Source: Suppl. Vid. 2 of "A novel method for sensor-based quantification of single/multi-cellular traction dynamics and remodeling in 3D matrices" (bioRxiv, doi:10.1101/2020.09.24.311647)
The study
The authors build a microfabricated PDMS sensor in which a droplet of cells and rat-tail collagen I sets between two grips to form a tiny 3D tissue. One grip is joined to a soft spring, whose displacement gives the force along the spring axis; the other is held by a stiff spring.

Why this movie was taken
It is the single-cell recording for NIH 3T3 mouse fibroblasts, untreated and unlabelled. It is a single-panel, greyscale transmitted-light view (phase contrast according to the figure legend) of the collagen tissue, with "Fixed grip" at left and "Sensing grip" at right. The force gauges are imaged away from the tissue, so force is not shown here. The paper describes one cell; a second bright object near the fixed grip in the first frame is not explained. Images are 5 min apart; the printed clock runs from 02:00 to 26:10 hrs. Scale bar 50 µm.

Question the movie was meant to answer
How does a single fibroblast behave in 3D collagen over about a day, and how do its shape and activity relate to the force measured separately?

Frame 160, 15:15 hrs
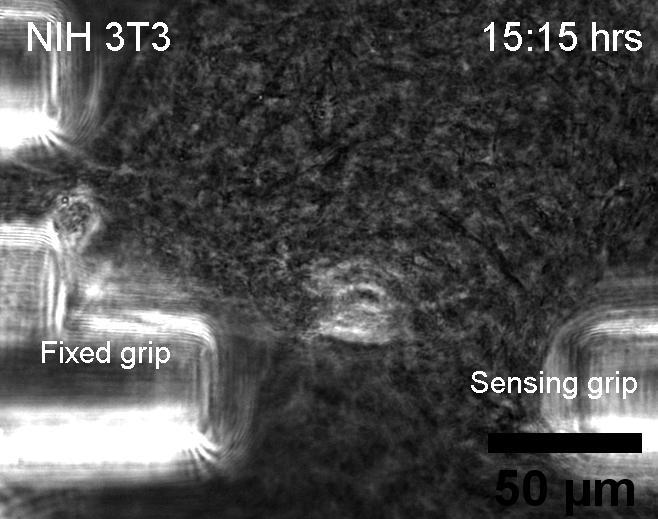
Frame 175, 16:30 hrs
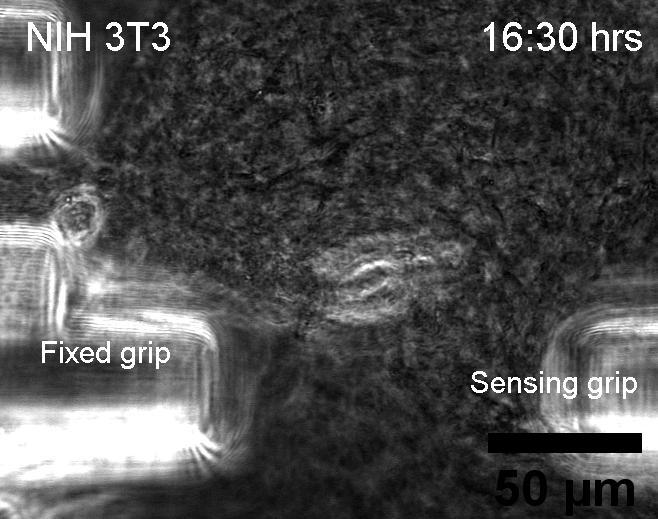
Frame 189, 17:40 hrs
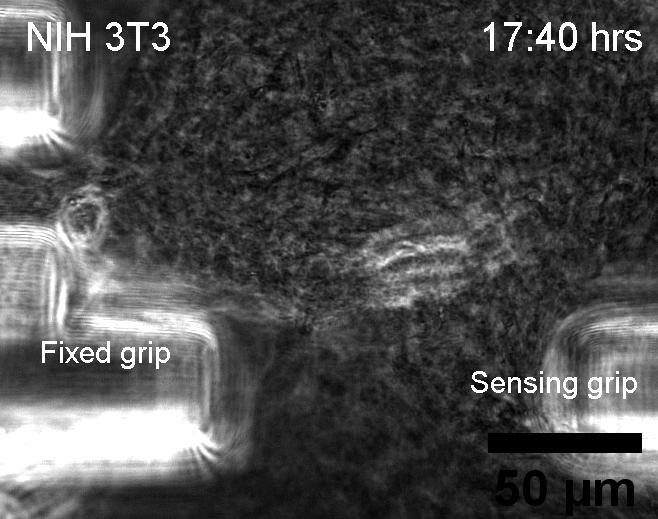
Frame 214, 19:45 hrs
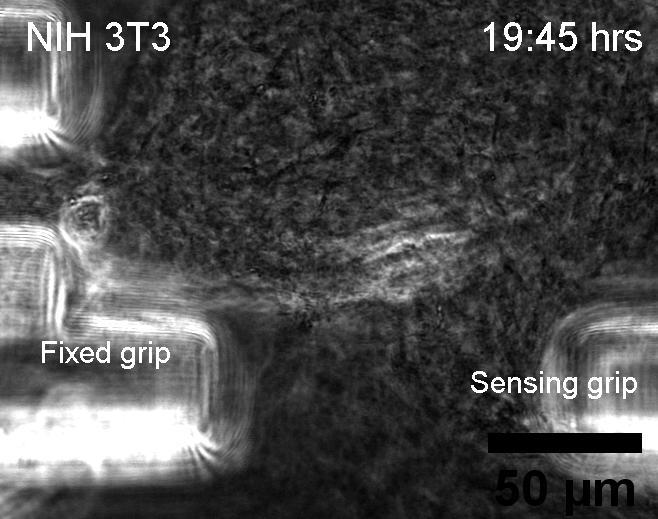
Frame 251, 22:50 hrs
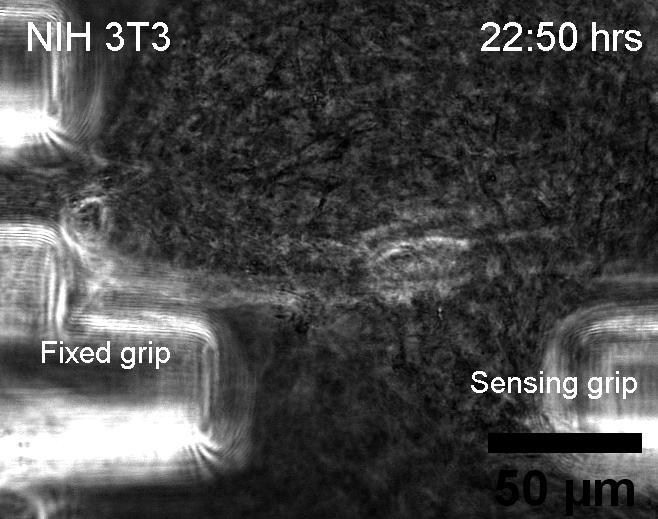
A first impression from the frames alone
The fibroblast leaves a lasting aligned collagen strap on the fixed-grip side after sensor load returns to rest. Seen: diffuse matrix along this edge becomes a straight, streaked band reaching the grip corner. The edge is drawn into the gel. The band survives process loss, return of the sensing grip to rest (about frame 269) and the focus jump at frame 287. My notes put the residual collagen shift at about 4.5 µm. No comparably distinct band forms on the sensing side, although the cell migrated that way. Known: fibroblasts can align collagen plastically, and aligned fibrils guide later processes. Inferred: one cell builds a one-sided mechanical track within hours. Residual tension, matrix laid down behind the cell or a thin retraction fibre could also explain it.

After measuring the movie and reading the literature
Fibroblast draws gel edge into a strap
In one recording, a single mouse fibroblast dragged the nearby free edge of its collagen gel inward by several micrometres and the edge became a straight streaked band that partly relaxed but stayed for hours; because the cell was never released, nobody can say whether the gel was permanently reshaped.

The decisive tests for a permanent strap were not done in this movie: force is never removed, collagen is not imaged specifically and membrane is not labelled. What follows is from one fibroblast and one strap.

A single 3T3 cell lies near the lower free edge of a small collagen tissue. Until about 15 h the edge toward the fixed grip is diffuse. As the cell polarises and moves toward the sensing grip, the edge is dragged inward and along its length. At 19-20 h, 5 of 5 overlapping edge patches have moved 6.0-7.6 µm, and 4 of 5 exceed every one of 51 gel patches (median 2.8, maximum 6.2 µm). A different tracking run gave 9.2 µm, and the kymograph about 8 µm inward, so the size is known only to about 2 µm. Streak coherency at the edge rises from under 0.30 to 0.53-0.62 and is unaffected by the late focus jump, while gel 20 µm above does not align.

The band is present to the last frame, but it does relax: all five edge patches lose 6-40% by 25.7 h, and only one then exceeds all gel patches. An earlier pull recoiled by more than half when its process detached. So elastic tension is clearly part of the story.

'After return to rest' fails. Late grip separation matches that at 7-9 h, when the published force is about 15 nN; the plotted force stops at 17.5 h. Grip separation and plotted force also covary with an unexpected sign, which I leave unresolved.

A band's appearance proves little. Ledge streaks look like grip fringes, and in the multi-cell 3T3 movie a bright streaked edge band exists from the first frame with little movement. The moving strap repeats in 0 of 3 other movies opened. Bright material changing path at frames 224-280 may be a cell process within the band.

The best explanation is that traction drew a slack edge into a taut cord. Plastic set is plausible from other work but untested here. The source shows the band in Fig. 4A, including its inset, without naming it in the text read; multi-cell 3T3 tissue barely stiffened. PMC5635002, with force release, already shows permanent aligned collagen bundles. Only the one-cell, free-edge geometry is left as new. Lysis or myosin inhibition with reflection imaging and a membrane label would decide it.

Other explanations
1. Held elastic tension only, no plastic set (about 0.4). For: cell still attached and spread; first pull mostly recoiled on detachment (1 of 1 event); 5 of 5 edge patches relax later. Against: most displacement remains over about 5 h; but load in that period is unknown.
2. The bright core is a cell process or retraction fibre (about 0.5 for the core, 0.15 for the whole band). For: bright material flickers and changes path within 5-10 min, frames 224-280. Against: surrounding texture moves with the edge; a bright piece at x~270-300 persists when a dark gap parts it from the cell at frames 283-291. A membrane label is needed.
3. Gel-edge or grip optics (about 0.1 as whole cause; accounts for the ledge streaks). For: Vid. 4 band without pulling, line at frame 1. Against: local displacement and the late rise of coherency.
4. Focus drift (about 0.05). For: early defocus, frame 287 jump. Against: coherency unchanged across that jump; displacement local.
5. New matrix deposition (about 0.05). Against: existing texture moves in bulk. Not directly tested.

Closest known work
Nearest, PMC5635002 (opened at passages): MDA-MB-231 cell pairs form aligned, dense collagen bundles, and a growing fraction stay after Cytochalasin D. Same: lasting aligned band from traction. Differs: two cancer cells, reflection imaging and real force release (more than 80 pairs); here one fibroblast, a free edge and a rigid grip, no release.
PMC6472805 (opened at passages): individual cells leave non-recoverable remodelling after decellularisation. Differs: centripetal recruitment, proper force-free state.
PMC2764386 (opened at passages): fibroblast protrusion and retraction displace collagen with force recording; no lasting strap in the passages read.
PMC2691583 (listing only): strain aligns and densifies collagen gels.
Left as new: only the geometry, one fibroblast drawing a free edge into a cord to an anchor, n = 1.

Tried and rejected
Fixed coherency box: the edge left it and it showed a fall, not a rise (0.40 to 0.07); replaced by an edge-following box. Phase correlation on the sensing grip locked onto printed overlay; replaced by template tracking, synthetic check 2.998 of 3 px. Automatic edge finding jumped between bands before about 12 h. One script failed on missing values. A small first grip patch in Vid. 4 drifted against its surroundings and was replaced by larger patches. My first claim of 'little recoil' and of a single 7.0 to 5.8 µm fall was narrowed after the 5-patch, 51-patch test. Chained tracking drops sub-pixel remainders at each reference change and has about 2 µm disagreement between runs.

